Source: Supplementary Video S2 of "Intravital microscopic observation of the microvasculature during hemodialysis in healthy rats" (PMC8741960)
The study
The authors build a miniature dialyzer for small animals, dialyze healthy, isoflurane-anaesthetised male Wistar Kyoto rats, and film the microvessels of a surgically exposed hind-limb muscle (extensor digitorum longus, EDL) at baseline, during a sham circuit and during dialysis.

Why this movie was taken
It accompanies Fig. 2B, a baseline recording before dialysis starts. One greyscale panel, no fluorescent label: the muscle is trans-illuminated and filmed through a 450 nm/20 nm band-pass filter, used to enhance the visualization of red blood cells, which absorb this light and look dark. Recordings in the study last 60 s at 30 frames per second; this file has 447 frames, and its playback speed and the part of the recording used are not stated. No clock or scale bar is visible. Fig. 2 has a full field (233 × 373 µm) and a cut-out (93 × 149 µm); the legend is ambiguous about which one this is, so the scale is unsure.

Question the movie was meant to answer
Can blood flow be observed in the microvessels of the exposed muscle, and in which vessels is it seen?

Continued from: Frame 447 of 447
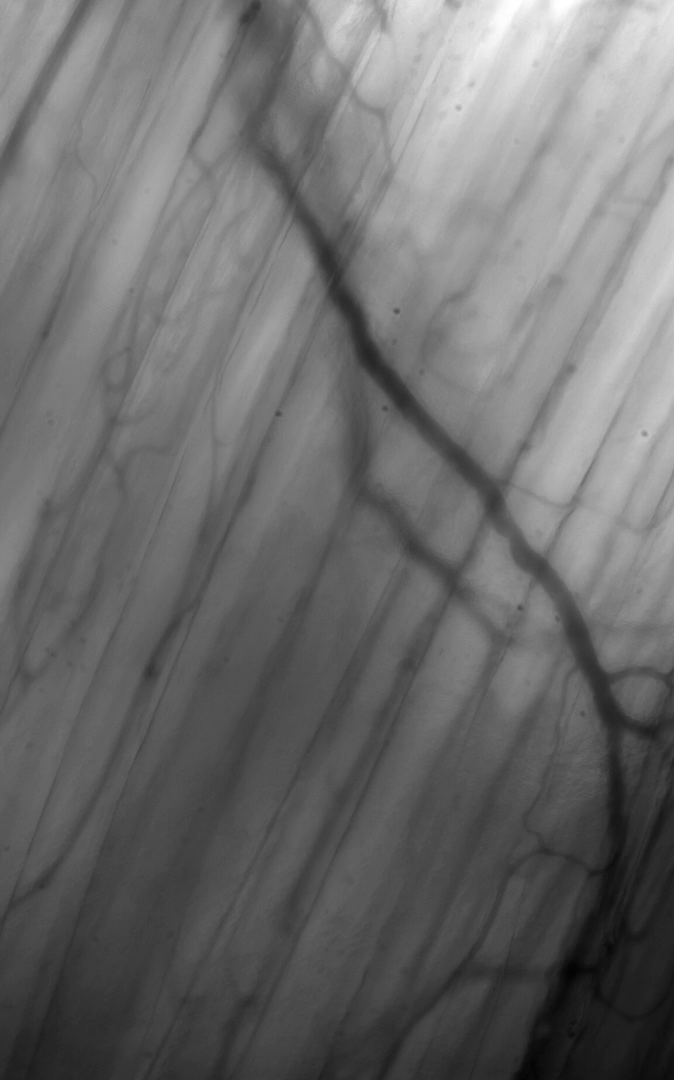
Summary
The EDL's lengthwise capillaries drain into the wider oblique vessel, a collecting venule, and its paler companion. Haemoglobin absorption shows red cells as dark trains and plasma as pale gaps, and both can be followed along the vessels. Gaps cross the fine arch into the venule (21–25, 90–98, 204–207), both arms of the small loop run toward it (313–317), and the crosswise vessel runs inward to it. The venule itself streams toward its upper end, most plainly when a dense band sweeps it at 330–337. Its calibre stays steady (variation of a few per cent at two positions), with no vasomotion evident. Pale bodies, probably leukocytes, creep along it at roughly 1–3% of red-cell speed. The muscle twitches sideways by less than a micrometre about every 39 frames. At 30 frames per second that is about 46 per minute, a plausible breathing rate in an isoflurane-anaesthetised rat (one trace showed 54, PMC11979124), and it suggests that the file plays in real time, about 15 s in all. The field softens slightly around 33–55, 85–100 and 198–215. No lasting loss of perfusion appears in the vessels followed.

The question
Yes: flow can be observed, and it is seen in the capillaries, the companion and the oblique vessel. Tracked patterns give a consistent direction in each, and the same measurement along fibres without a vessel gives no steady flow. Converging branches, together with rolling bodies that in other tissues are frequent in venules and rare in arterioles (PMC4208634), identify the oblique vessel as a venule with high confidence. No feeding arteriole was identified. If the larger field applies (the oblique vessel is then 7–9 µm wide; the smaller field would make it only about 3 µm), approximate speeds are 0.06 mm/s in the slowest thin capillary, 0.2–0.6 mm/s in several others and 0.7–1 mm/s in the venule. Resting rat EDL capillaries averaged 0.15 mm/s in another study (PMC7064932). Scale and frame rate are not confirmed, so these numbers are tentative.

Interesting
First, the thin curved capillary near the small loop carries mostly plasma: red cells occupy its middle in only about an eighth of the frames, as two long trains (about 84–112 and 346–370) and a few single cells, always toward the crosswise vessel. Intermittent red-cell supply was found in 10–15% of red-cell-containing EDL capillaries elsewhere (PMC7064932). High confidence in the pattern, low in its cause, which could be unequal sharing at an upstream branch. A plasma dye with labelled red cells would separate plasma flow from stasis.

Second, the small loop's two arms are parallel routes into the venule that lose cells at different moments: the upper at 313–316 and 325–327, the lower at 319 and about 328. High confidence in varying cell content, moderate in uneven sharing at their upstream branch. Imaging that branch would test it.

Third, pale bodies roll along the venule, and one nearly halts after about frame 410. They are probably leukocytes, perhaps slowed because surgery has mildly activated the vessel wall. Moderate confidence in identity, low in cause. A leukocyte label and a less exposed muscle would tell.

Fourth, the lengthwise capillary left of the companion keeps a dark, blunt lower end, yet red-cell trains emerge from it and run up (75–85, 281–294). It is therefore probably where the vessel turns up from depth, not a plug. A z-stack would confirm it.

